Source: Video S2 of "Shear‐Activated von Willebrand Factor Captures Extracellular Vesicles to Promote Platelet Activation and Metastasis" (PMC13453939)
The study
The authors use microfluidic channels coated with von Willebrand factor (vWF), a large blood protein that changes shape under shear, to study how platelets, tumour-cell-derived extracellular vesicles (EVs) and cells behave under flow.

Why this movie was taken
It compares EVs from control melanoma cells (shCTL, upper panel) with EVs from cells in which tissue factor, an initiator of coagulation, was knocked down (shTF, lower panel). EVs are perfused with platelets, erythrocytes, plasma and calcium; the text indicates that vWF lacking the A2 domain, resistant to cleavage by plasma ADAMTS13, was used. Green: platelets. White: EVs. Red: antibody to CD62P (P-selectin), a marker of platelet activation. Erythrocytes are not labelled in the colour key. Shear stress is raised during the movie; the printed value is 10 dyn/cm2 in the first frame and 80 in the last. No clock is printed; frame interval unknown. Scale bar 100 µm. The frames say B16F10 (mouse melanoma); the supplementary legend says MV3, so the EV source is inconsistent.

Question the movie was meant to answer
How do platelets, EVs and the CD62P signal on the vWF-coated surface change as shear stress changes, and does this differ between the two EV types?

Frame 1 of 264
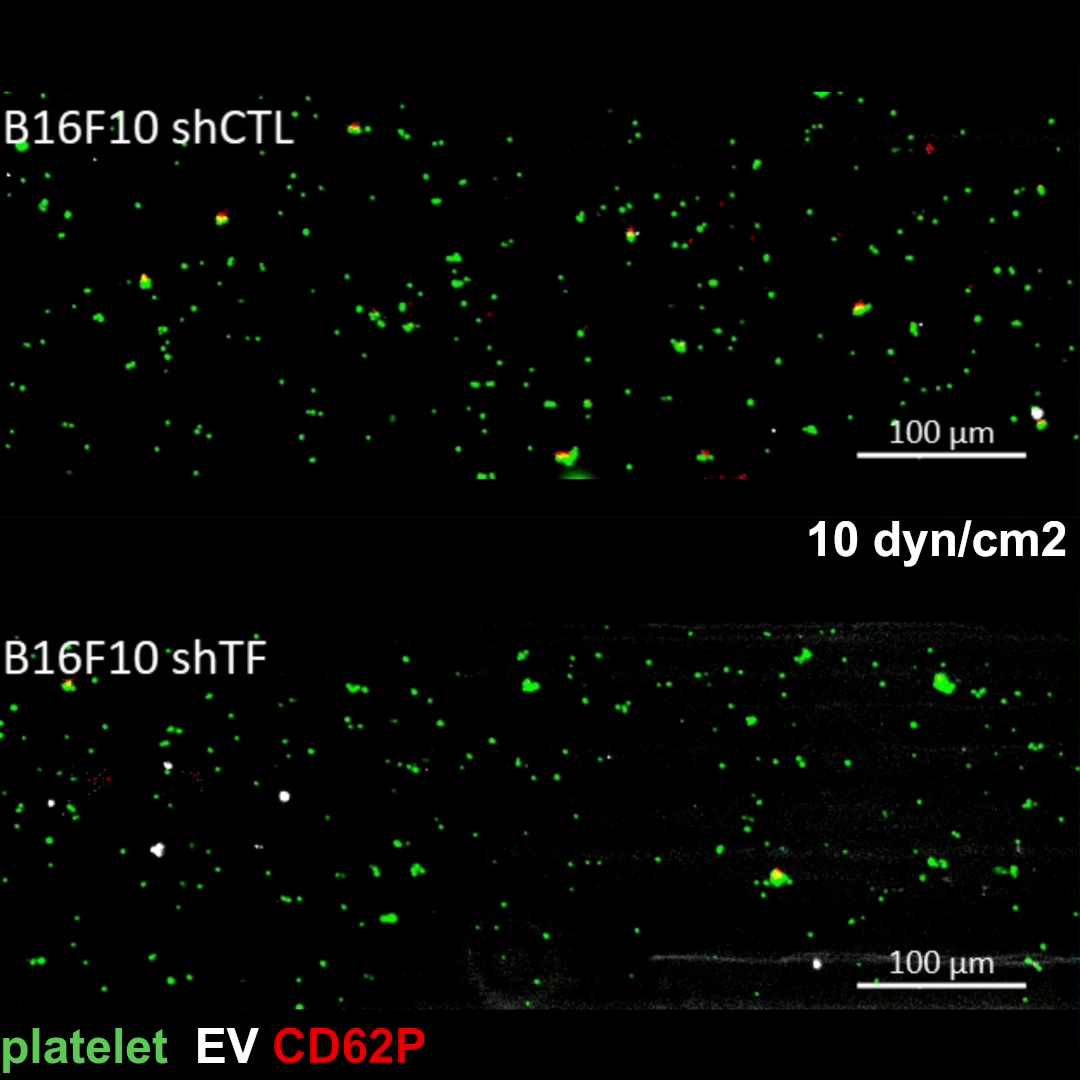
Platelets in these channels meet a vWF-coated wall under flow. In other work, shear exposes vWF's A1 domain, which captures platelets through GPIbα in short-lived bonds; activated integrin αIIbβ3 then makes adhesion firm and links platelets together. Losing the A2 domain removes the ADAMTS13 cutting site, so plasma should not trim these vWF strings. Tissue factor on tumour EVs can bind factor VIIa and, with the calcium supplied, drive thrombin formation. Thrombin makes platelets release α-granules, bringing P-selectin (CD62P) to their surface. The experiment asks whether EV tissue factor alters this response as shear rises.

At 10 dyn/cm2 the platelets are mostly singles or small clusters in both channels, with no large thrombus. A few have already degranulated: CD62P marks several clusters with shCTL EVs but only a couple with shTF EVs, a difference too small to credit to tissue factor yet. The CD62P signal sits about 2 µm toward the same cross-flow side of nearly every cluster in both channels, so it is a fixed offset between channels and not P-selectin exposed on one face. EVs are sparse; some shCTL EVs touch platelets, while the brightest shTF EVs, probably clumps, mostly lie apart. One frame cannot separate adherent from passing platelets, and the faint streaks in the shTF panel are not countable EVs.

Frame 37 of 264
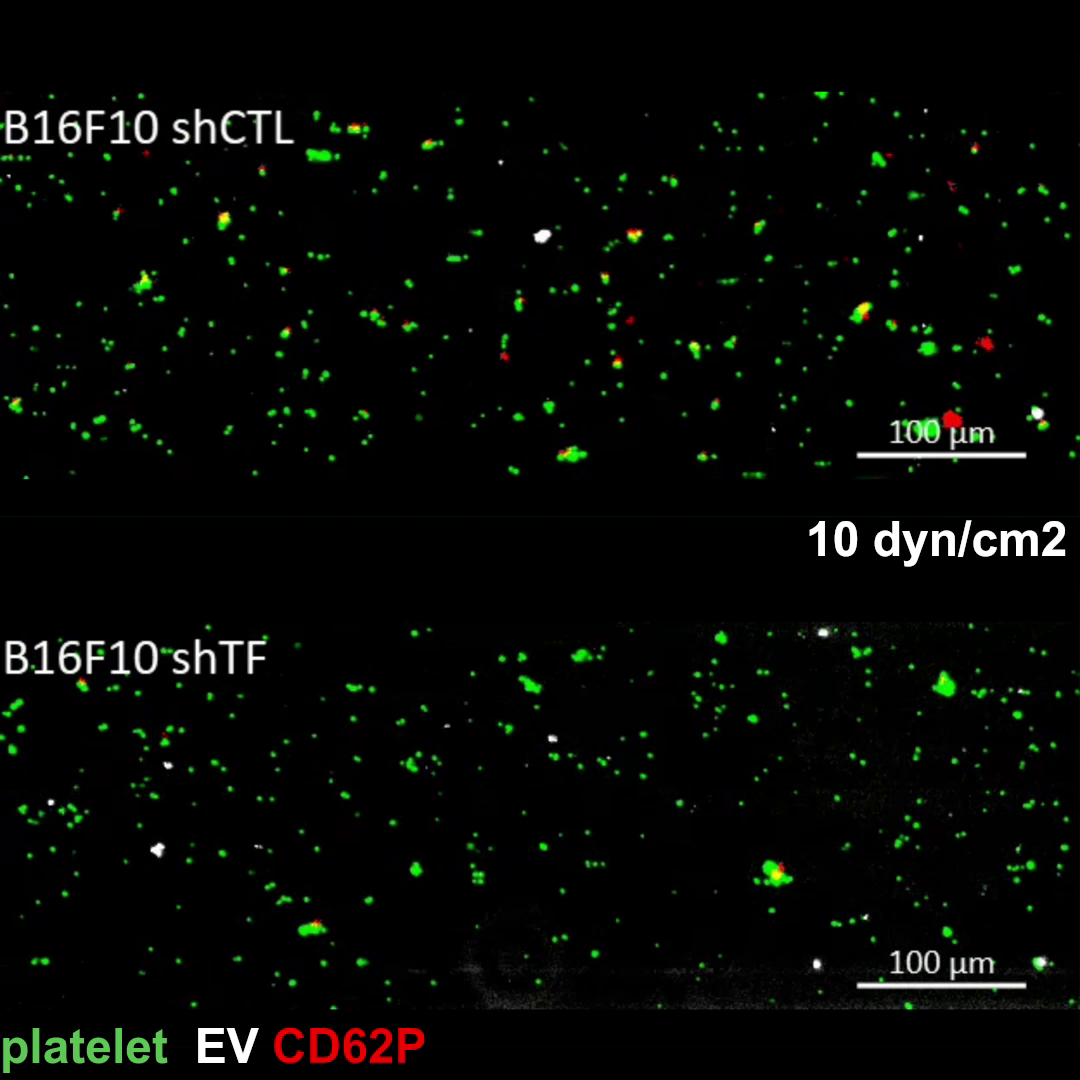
Shear has not yet risen, but platelets with shCTL EVs are activating at more sites: CD62P now marks many small clusters and single platelets, while with shTF EVs it stays on only a few. That fits tissue factor-driven thrombin releasing α-granules, though one field per condition and passing aggregates leave this tentative.

Adhesion ranges from firm to mobile in both channels. Several clusters hold their place, probably through αIIbβ3, and a CD62P-bearing shTF cluster recruits more platelets. Another shTF cluster translocates downstream and slows, as expected if vWF–GPIbα bonds break and re-form. Its CD62P signal runs ahead of its platelet signal, then converges as it slows, so on moving clusters this offset reflects sequential exposures. A large CD62P-positive shCTL aggregate also creeps, then probably jumps downstream.

Several shTF EVs arrive and stay, some without visible platelets, so strong TF expression and a visible platelet partner seem unnecessary for their capture; direct vWF binding is possible.

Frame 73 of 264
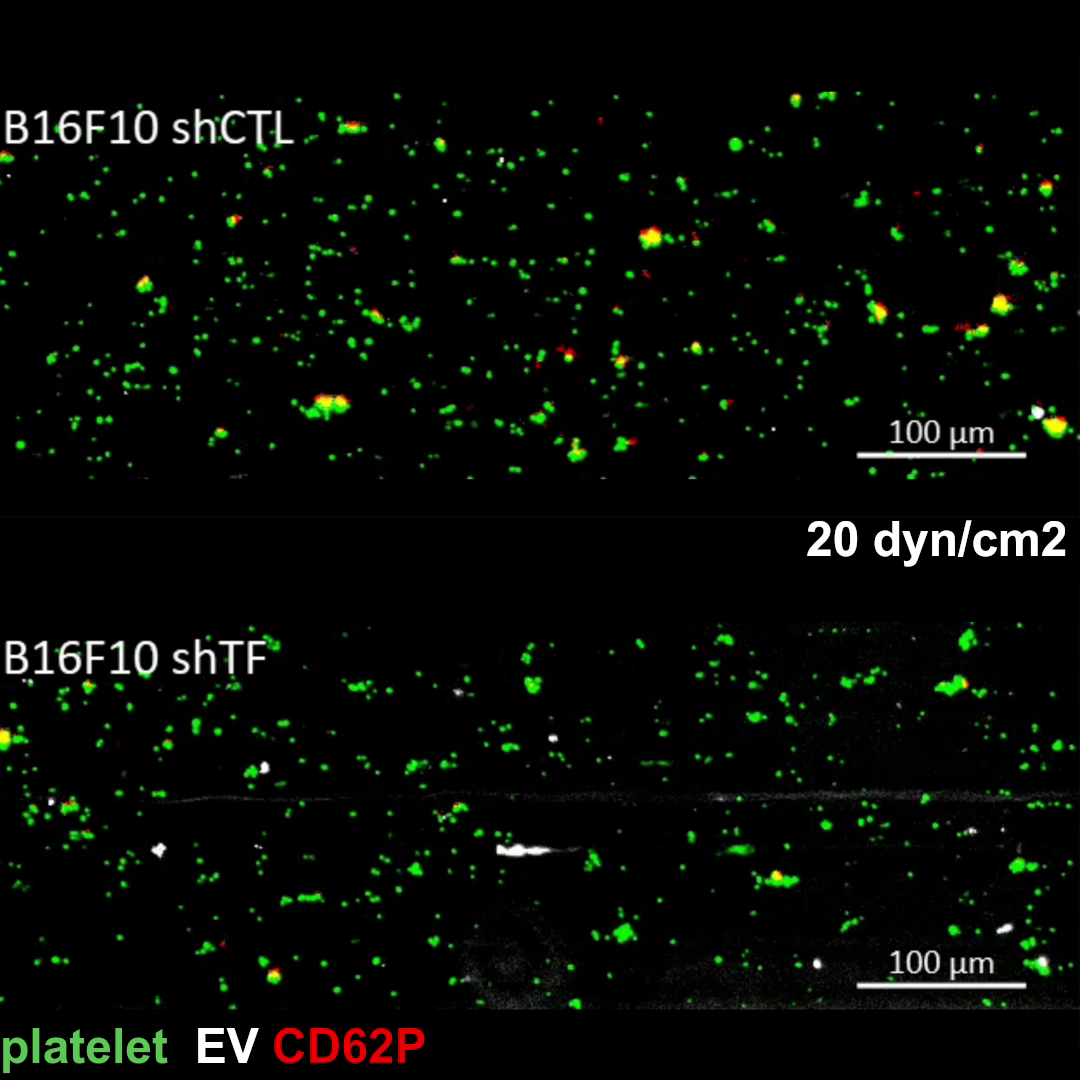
At the printed 20 dyn/cm2, platelets are not stripped from vWF; both surfaces gain more singles and small clusters. Much of that gain arrives in one image update, with more than half of the earlier platelet signal shifted or gone in both channels at once, so the recording was probably interrupted there. Tethered vWF begins to stretch near 15 dyn/cm2 in other work (PMC5567343), so faster delivery and greater A1 exposure would probably both raise GPIbα capture.

The shCTL channel also gathers large aggregates that arrive already CD62P-positive. One lodges beside a stationary EV before the rise and stays; others slow and settle afterwards, their CD62P and platelet signals converging as they stop. These platelets degranulated upstream, so the growing CD62P signal reflects captured aggregates as well as local activation. One aggregate brushes an adherent cluster, then probably moves on.

With shTF EVs, one large CD62P-positive aggregate sweeps through without arresting, but another lodges at the upstream edge. Tissue factor knockdown therefore does not abolish activation, though CD62P remains sparser here. One long-held shTF EV disappears at the same abrupt update while several others stay, suggesting attachments of unequal strength; the elongated EV signal is probably a clump moving during exposure.

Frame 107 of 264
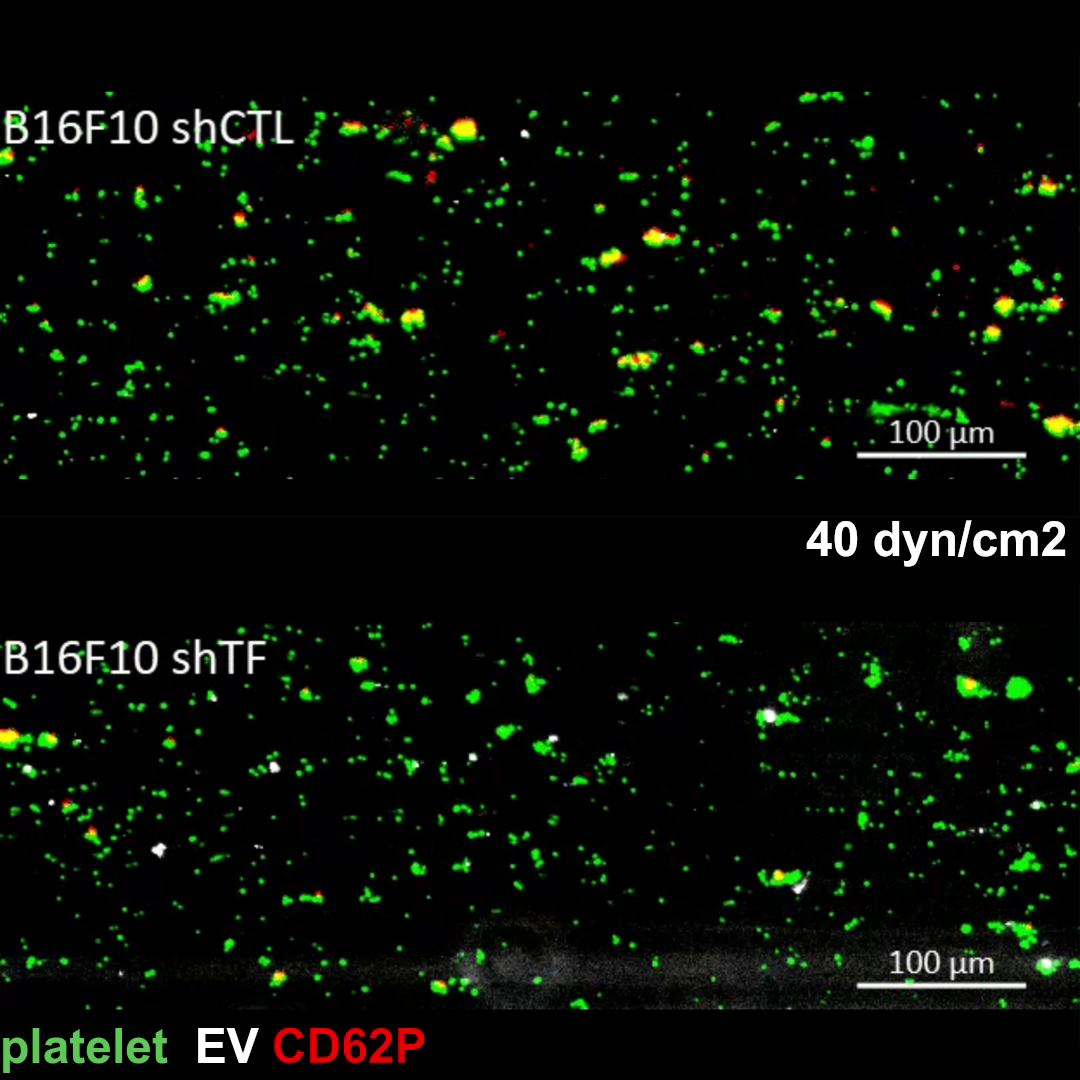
Clusters are turning over while the printed shear is still 20 dyn/cm2. With shCTL EVs, a large CD62P-positive aggregate holds for several frames, then breaks free; its CD62P signal jumps far downstream of its platelet signal as it leaves. Drag on such a protruding mass probably overcame its vWF–GPIbα and αIIbβ3 bonds. Other CD62P-positive aggregates replace it: one slides, slows and settles, while a small anchored cluster grows in place, probably by catching activated platelets. The bright EV beside a lodged shCTL aggregate is lost although the aggregate stays.

With shTF EVs, large CD62P-positive aggregates also pass, and another cluster lodges just downstream of the one at the inlet side, but fewer CD62P-positive clusters stay. Two arriving shTF EVs stop beside platelets, one at a CD62P-positive cluster. A solitary EV persists while another vanishes, so platelet contact is not decisive. The printed value has just turned to 40 over an unchanged image, so nothing here yet reports the new shear.

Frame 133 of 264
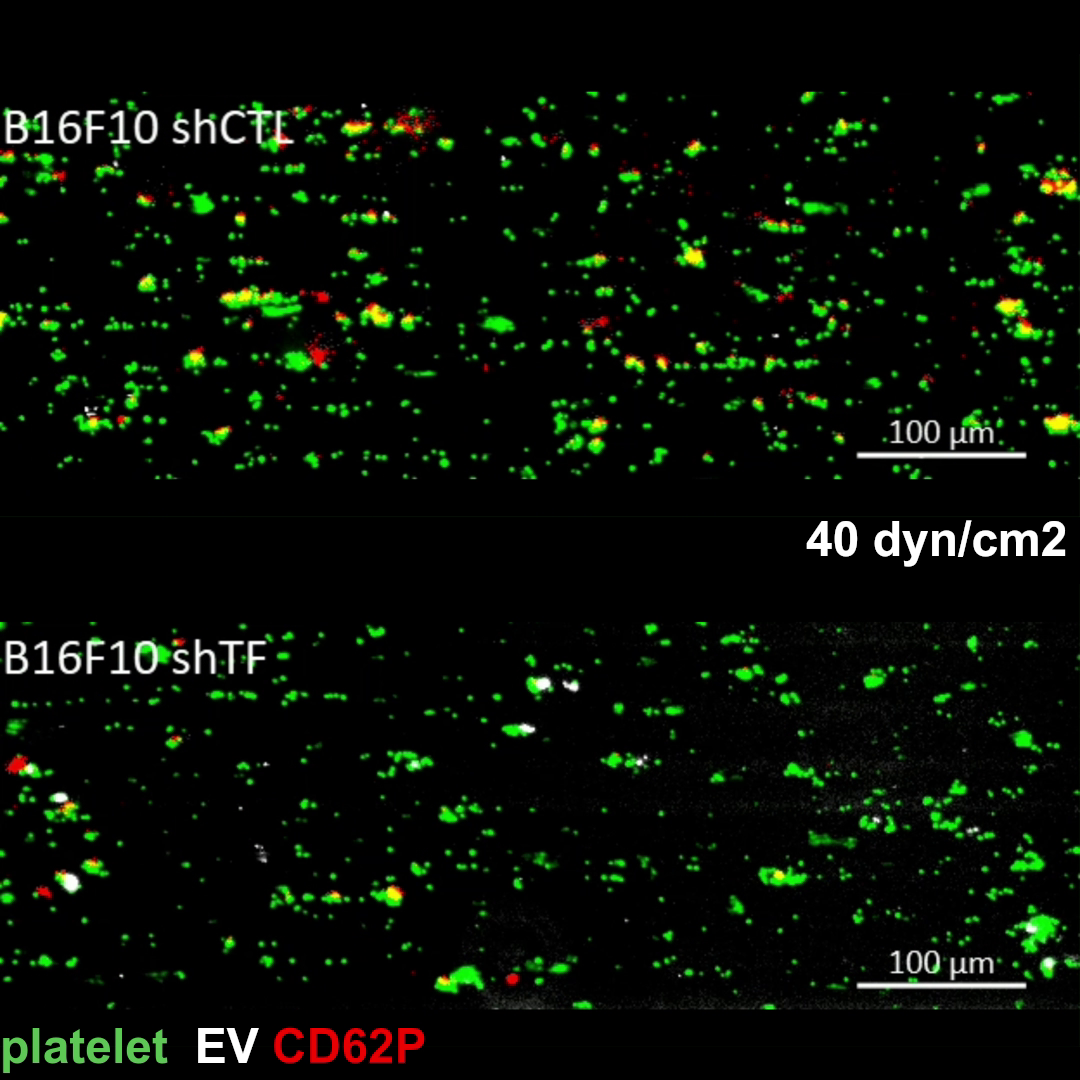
At the printed 40 dyn/cm2, platelets keep accumulating but rearrange along the flow. With shCTL EVs, a CD62P-positive cluster creeps downstream without escaping, and another aggregate stretches into a flow-aligned row that lengthens. Shorter rows form with shTF EVs. Platelets may be decorating extended vWF strings: in the same study's platelet movie, rows form on vWF but not on albumin. vWF is unlabelled here, though, and rolling could also draw such lines. In the last update about half of the earlier platelet signal is displaced in both channels at once, so the recording probably has a gap there.

Capture and loss now run together. A large shCTL aggregate detaches while others hold and more CD62P-positive ones arrive. With shTF EVs, an incoming aggregate stretches out at the clusters lodged at the inlet side, and all of it is then lost.  CD62P-positive clusters remain fewer here, though not absent.

EV attachment stays unequal. One shTF EV soon leaves its CD62P-positive cluster; late in the interval the EV long held beside platelets and the long-held solitary one are lost too, while a newly arrived EV stays beside platelets and others join near it and at the inlet. A long-held shCTL EV is joined by a CD62P-positive cluster; both later appear farther downstream, probably dragged together.

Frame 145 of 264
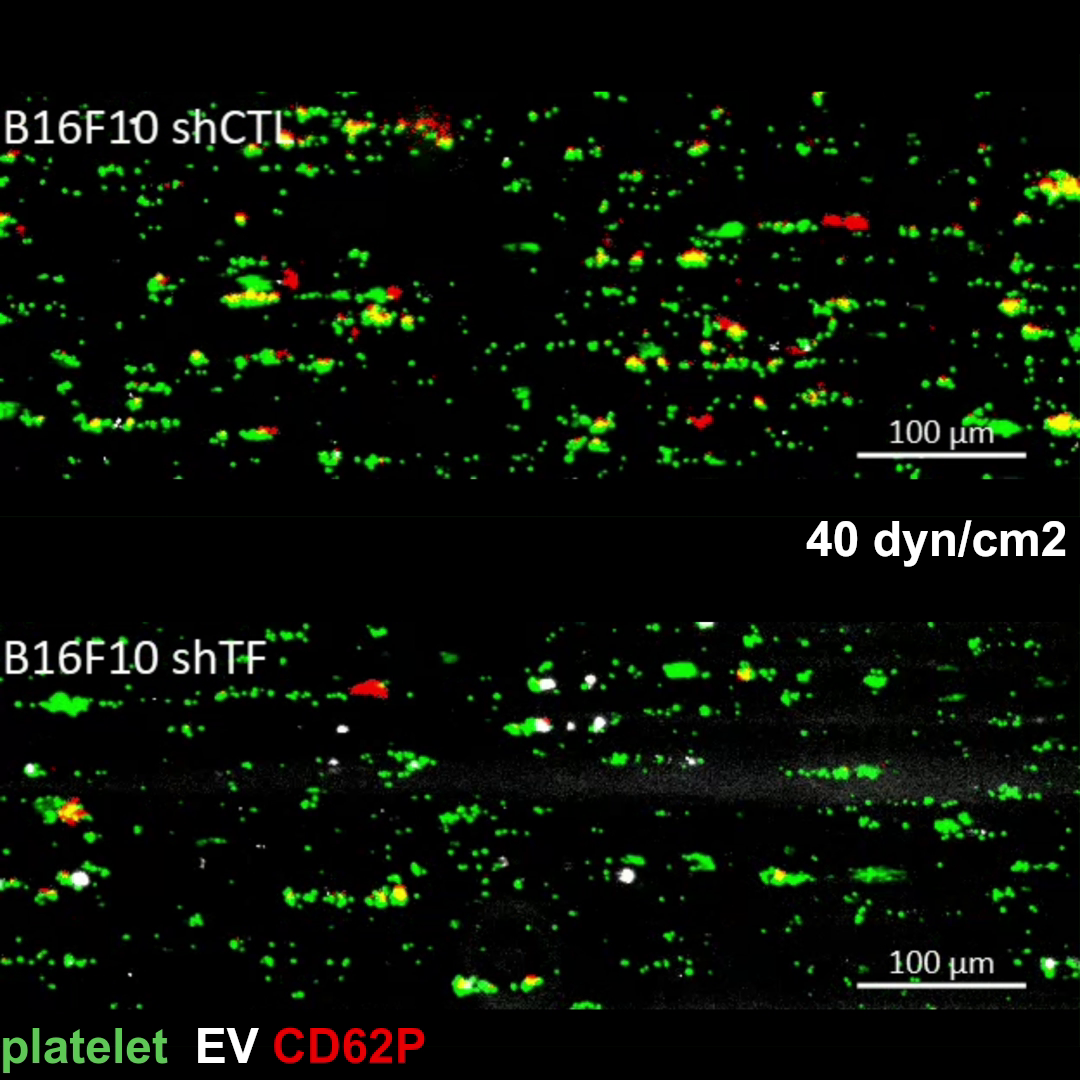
At a steady 40 dyn/cm2, the surface sorts aggregates by bond strength: long-held CD62P-positive clusters keep their places while larger, probably weakly anchored masses pass or detach. With shCTL EVs, an elongated mid-channel cluster and several downstream ones persist, but the large aggregate below that cluster leaves. In the last frame each channel probably carries a fast CD62P-positive aggregate, its CD62P signal well downstream of its platelet signal. The shTF EVs therefore still coexist with activated platelets, though fewer such clusters stay.

Arrest also continues. In the lower shTF channel, a platelet mass resolves into two compact CD62P-positive clusters, while a large EV-bearing aggregate downstream is lost.

The clearest EV change is with shTF: bright EVs gather in short flow-aligned rows beside platelets, and one creeps downstream without escaping. A shared vWF strand could tether them, though platelets could also hold them. The shCTL EVs near the inlet shift downstream but remain among lined-up platelets. Strong tissue factor expression still seems unnecessary for EV retention.

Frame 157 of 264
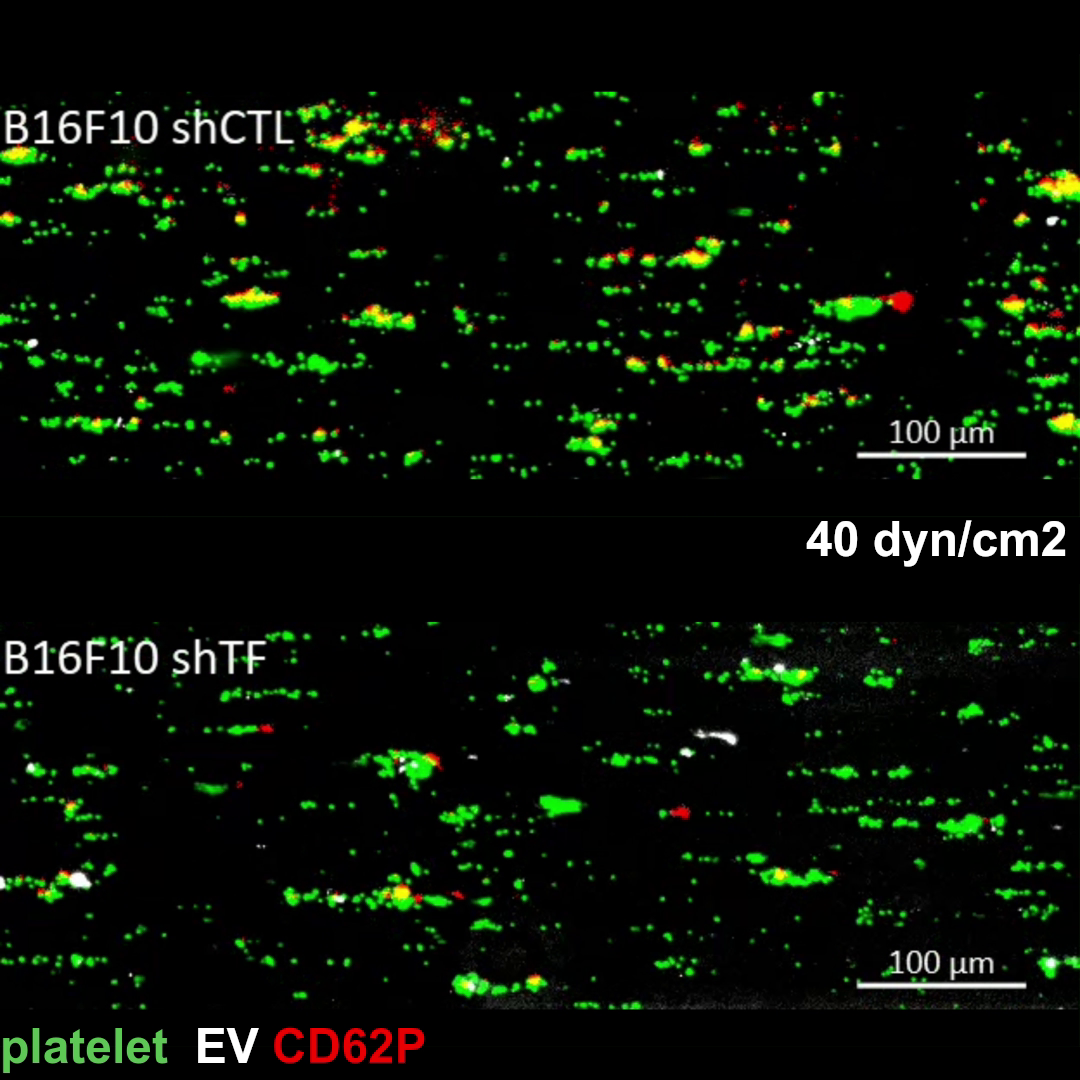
With shTF EVs, attachment now looks like a yielding tether. The three-EV row beside platelets first slides about 10 µm downstream, its platelet cluster creeping with it, then leaves within one image update. Some platelets stay behind, and a stretched EV signal appears about 65 µm farther along. These are probably the same EVs dragged together, perhaps on a shared vWF strand that slipped, though a fresh clump could look alike. Several neighbouring EVs also vanish, while another creeps along a CD62P-bearing cluster and the large inlet-side EV holds.

The earlier fast aggregates in both channels are gone, confirming transit. In the shCTL channel, compact CD62P-positive clusters outlast a mass passing beside them, more gather near the inlet, and a new aggregate passes with a shorter CD62P offset, so it is probably slower.

With shTF EVs, a CD62P-positive aggregate reaches an EV-bearing cluster and another sweeps by, but the inlet-side one is lost. Activation persists; fewer such clusters are retained.

